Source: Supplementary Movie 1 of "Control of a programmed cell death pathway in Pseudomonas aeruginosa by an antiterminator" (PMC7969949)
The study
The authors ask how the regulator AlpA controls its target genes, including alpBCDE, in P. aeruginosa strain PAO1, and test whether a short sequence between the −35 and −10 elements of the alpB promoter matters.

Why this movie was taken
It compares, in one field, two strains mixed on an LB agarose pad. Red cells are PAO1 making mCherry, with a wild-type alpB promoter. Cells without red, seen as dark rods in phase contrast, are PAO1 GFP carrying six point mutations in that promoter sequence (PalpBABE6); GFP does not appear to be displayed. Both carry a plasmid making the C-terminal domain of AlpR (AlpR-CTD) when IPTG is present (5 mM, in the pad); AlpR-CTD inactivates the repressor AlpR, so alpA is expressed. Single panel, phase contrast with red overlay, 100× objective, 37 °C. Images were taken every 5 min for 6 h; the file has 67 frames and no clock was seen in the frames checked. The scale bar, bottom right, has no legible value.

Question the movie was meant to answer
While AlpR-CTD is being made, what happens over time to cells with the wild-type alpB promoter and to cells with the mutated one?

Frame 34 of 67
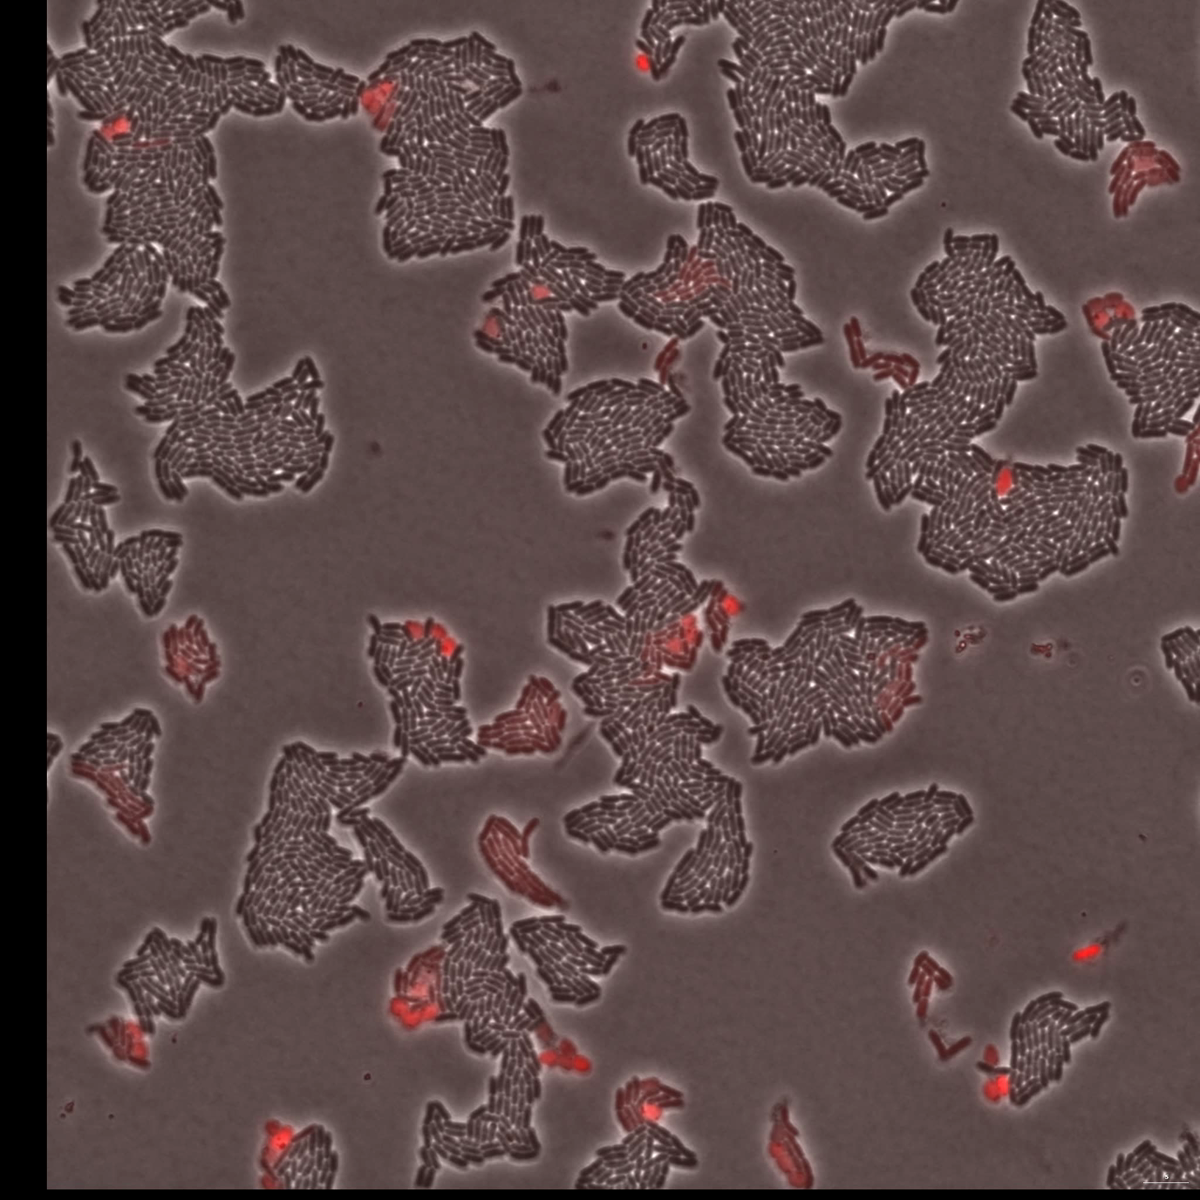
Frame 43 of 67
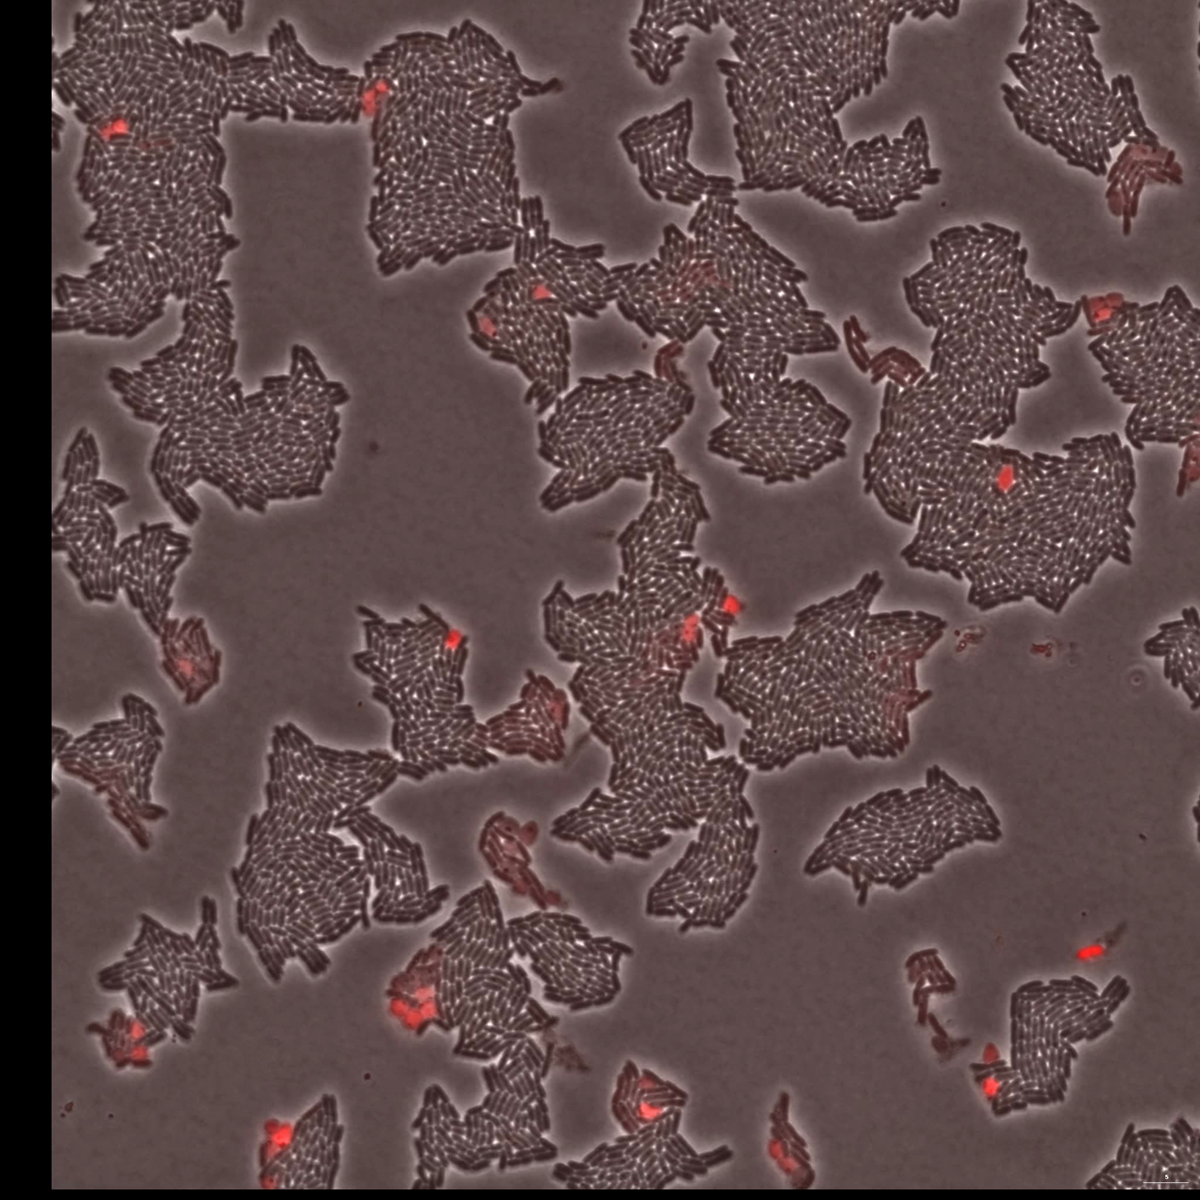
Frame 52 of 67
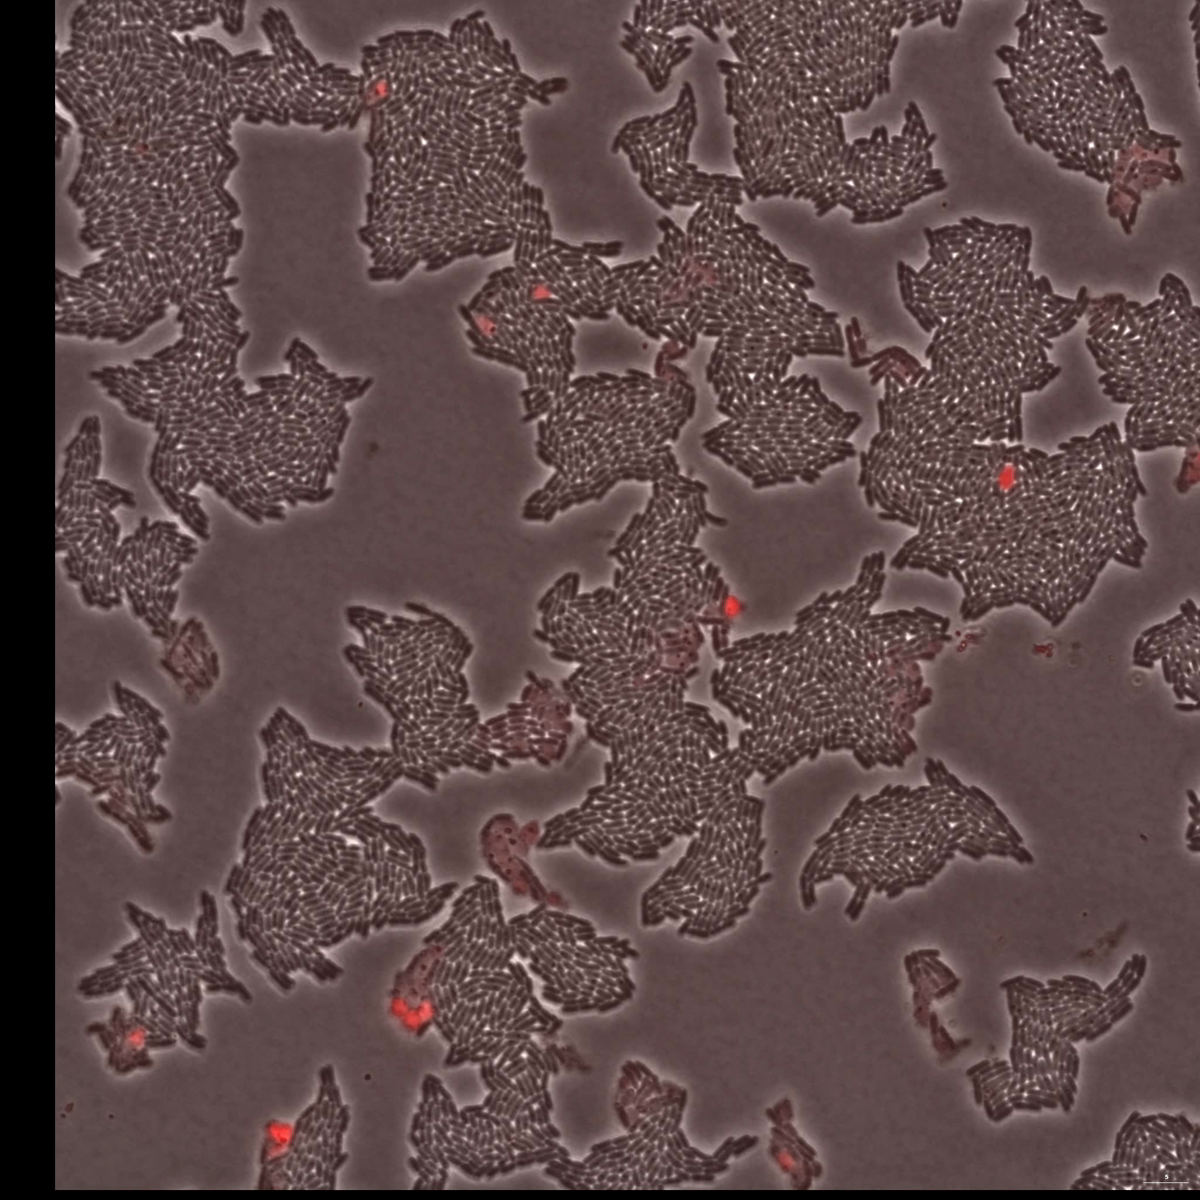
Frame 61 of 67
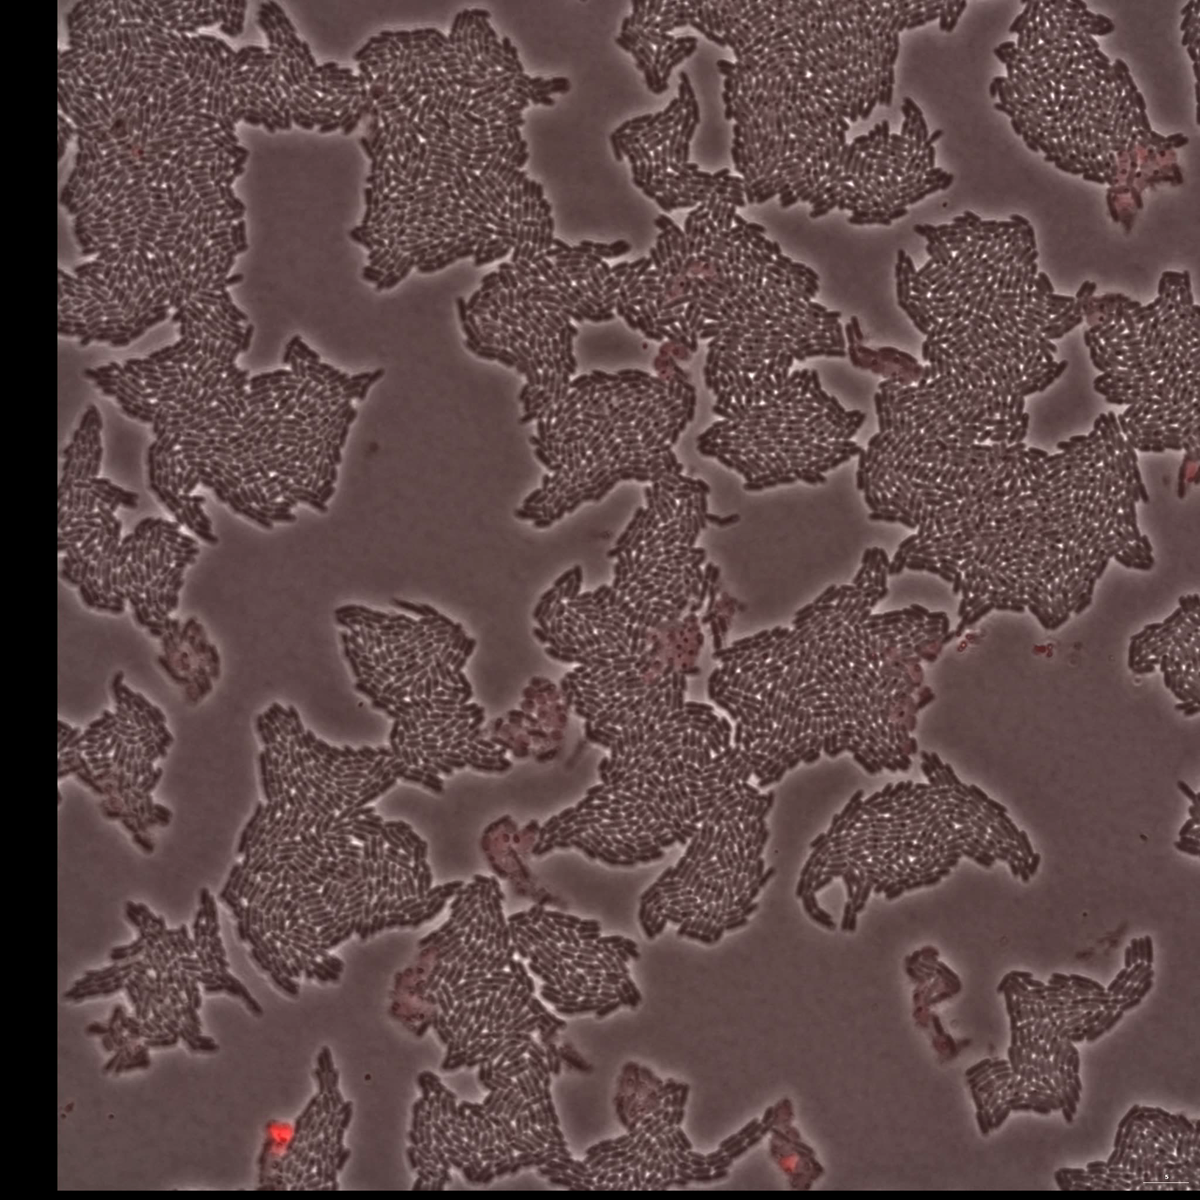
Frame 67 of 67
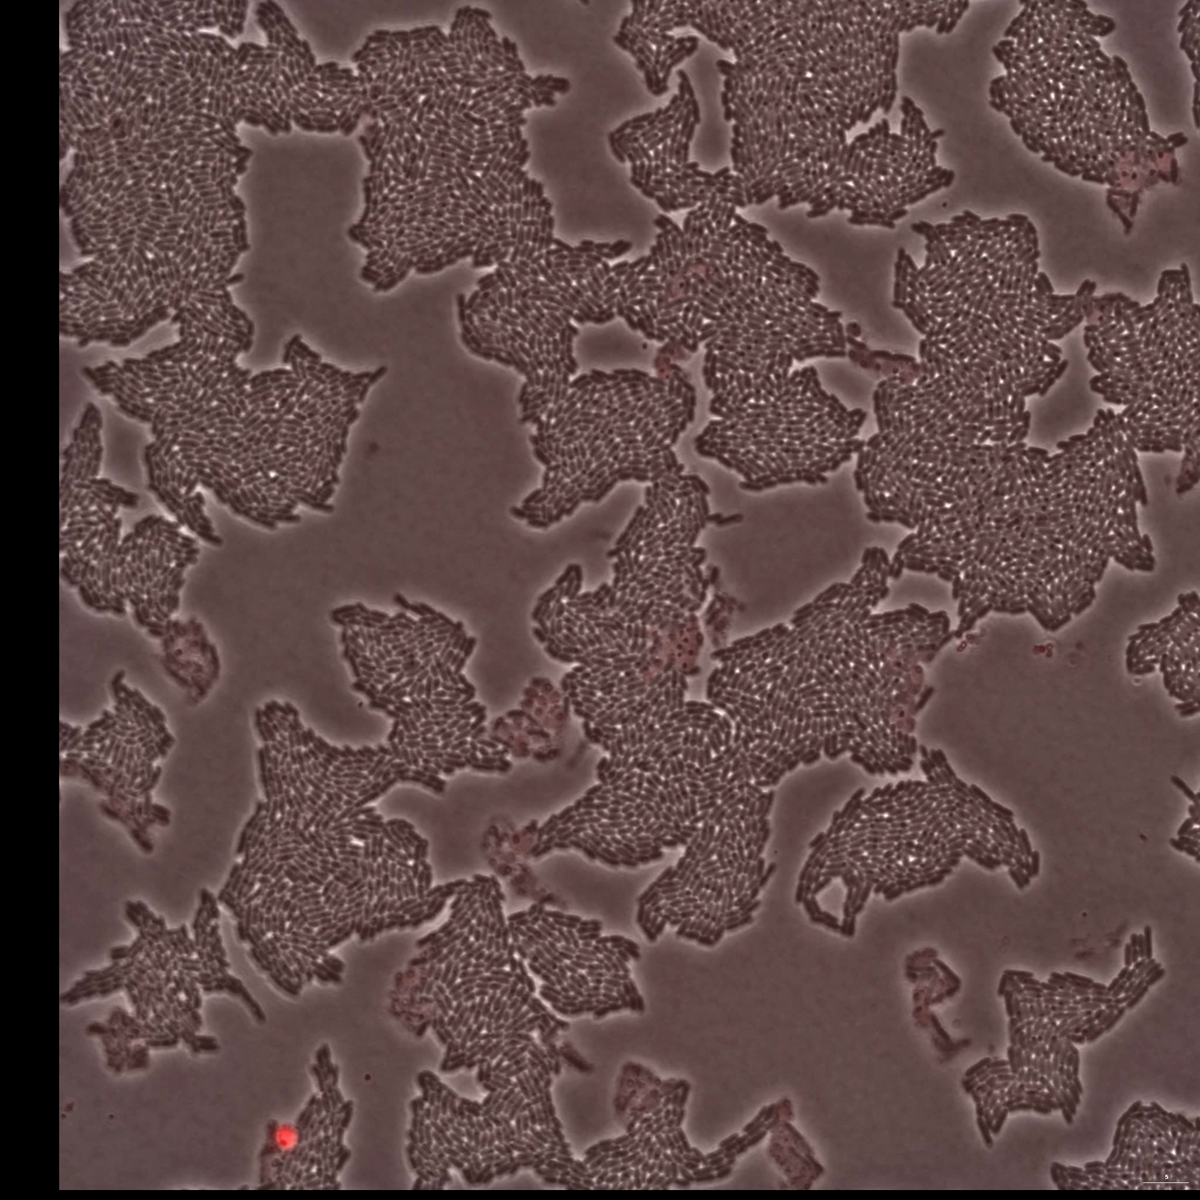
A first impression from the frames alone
Long-arrested wild-type cells in unrelated places are lost together in short bursts. Between frames 43 and 44 a bright cell on a mutant colony edge and the isolated bright wild-type remnant in the lower right both lose their mCherry, and one packed wild-type family changes texture. Between frames 53 and 55 several bright cells in separate colonies vanish, after surviving up to hours. These cells are not close relatives or neighbours, so independent Alp dosing does not readily explain the coincidence. Inference: a field-wide change, such as pad osmolarity, oxygen, nutrient exhaustion or a stage or light disturbance, may tip already weakened cells over. Chance clustering among few cells is possible.

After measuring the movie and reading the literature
No firm evidence that scattered cells die together
In one film, bacteria with an intact self-lysis promoter burst one by one in scattered places, and the 65 deaths scored show no more bunching than chance if risk rises steadily, although a very small shared burst could not be ruled out.

Wild-type cells forced to switch on the Alp pathway can stop growing, swell and stay bright with mCherry before bursting. The first reader saw such cells vanish together at frames 43-44 and 53-55 and suspected a field-wide trigger.

What would settle this cannot be run: there is no second field, acquisition log or applied shift. Small bursts are also hard to detect: planted four-cell bursts were found in only 7-41% of trials.

The deaths themselves are real. Seven clear named losses, two at frame 44 and five at frames 53-55, each fall to background in one interval; an eighth is weak and lies on the border. They are mostly far apart. The red family said to change texture does so cell by cell over frames 41-48.

Synchrony is not established. I scored 65 abrupt losses, 41 of them in frames 26-63. Under a smoothly varying risk their spread is ordinary (scan p 0.12-1.0), as it is under a risk per bright cell that rises with time (p=0.67) and under time jitter (p 0.31-0.83). The largest late count, four at frame 51, was not on the reader's list.

Several results pull the other way. A constant risk leaves frames 51 and 53-55 clearly in excess, but fits the movie poorly overall (p=0.027). With rising risk and the window left out, frame 44 is ordinary (p 0.14-0.47), while frames 53-55 give p 0.03-0.27 and frame 51 p 0.03-0.09, before correcting for windows picked by eye. About five of nine bright cells present at frame 52 were gone by 55. Background red steps at frames 44 and 54 rank fifth and fourth of 37, in opposite directions. Against a strong trigger, 20 of 25 bright maxima persisted at frame 44, and drift and colony growth show no exceptional step.

The slow change is seen, its cause untested: losses per bright cell-frame rise from 12/430 to 7/38. Ageing, lysis-protein build-up, pad change and light dose are not separated; fluorescence light does raise explosive lysis in this species by another route (PMC4834629).

The source paper shows lysis and dwindling red cells in Fig. 3g, with no lysis timing in the passages or Supplementary Information read; most of the peer review file was unreadable. The nearest opened work shows asynchronous single-cell lysis in phage lysogens (PMC3166277). Verdict: real deaths, most likely chance coincidence in time in this one field, low interest.

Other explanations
1) Abrupt field-wide trigger (osmotic, oxygen, stage, light): about 8%. For: 5 losses in frames 53-55 and 4 at 51; constant-hazard excess; slightly large background steps at 44 and 54. Against: no excess once hazard rises, 20 of 25 bright maxima persist at 44, no step in shift or colony growth, opposite-sign background steps, windows chosen after looking. Needed and not possible: several fields of one pad, acquisition log.
2) Slow shared change raising risk, as contributor to the best explanation rather than an alternative: about 30%. For: hazard rises while colony area added per frame falls from about 11,000 px (frame 37) to about 3,900 (frame 55) and background red drifts up about 3 grey levels. Against: age and clock time are confounded.
3) Light dose as contributor: 10-15%. For: fluorescence imaging raised explosive lysis in PMC4834629. Against: regular exposure predicts a smooth rise, not bursts. Untested here.
4) Artefact (bleaching, display, focus, frame splice): about 2% for the 7 clear losses; higher for the border loss (268,1183) and for dim or displaced detections, several of which looked doubtful by eye.
5) Neighbour-to-neighbour spread: about 3%; same-frame pairs are mostly far apart (1 of 26 within 100 px).

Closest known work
Nearest opened: PMC3166277 (passages): single lambda lysogens lyse at stochastic times in a uniform environment, and KCN poisoning makes them more synchronous. Same: asynchronous single-cell lysis without an outside trigger. Differs: E. coli phage holin, spread of minutes. PMC7969949 (source, opened): same cells and lysis, no timing analysis in passages read. PMC4834629 (opened, passages): P. aeruginosa cells round and explode, 86% of round cells in under 60 s, some much longer; fluorescence light raises frequency. Differs: pyocin endolysin Lys, not Alp. PMC4353708, PMC7372221: search abstracts only, not opened. McFarland 2015 (PNAS), cited by the source for this pathway, was not found by search and not read. What is left as new: at most the rising per-cell hazard of Alp-induced cells in one film; its cause is untested.

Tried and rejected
Burst tests: overdispersion and 1-3 frame scans at four thresholds, rising-hazard model, jitter null with planted bursts: no significant clustering. Constant hazard: rejected as a fit (chi2 p=0.027), but under it frames 51 and 53-55 look excessive. Leave-window-out rising hazard: frame 44 never significant; frames 53-55 below 0.05 in 1 of 8 settings and frame 51 in 5 of 8, uncorrected. Steps in drift and colony growth: none exceptional; background red steps at 44 and 54 are in the upper range. Sudden texture change: gradual instead. Separating age from clock time: back-track too approximate.

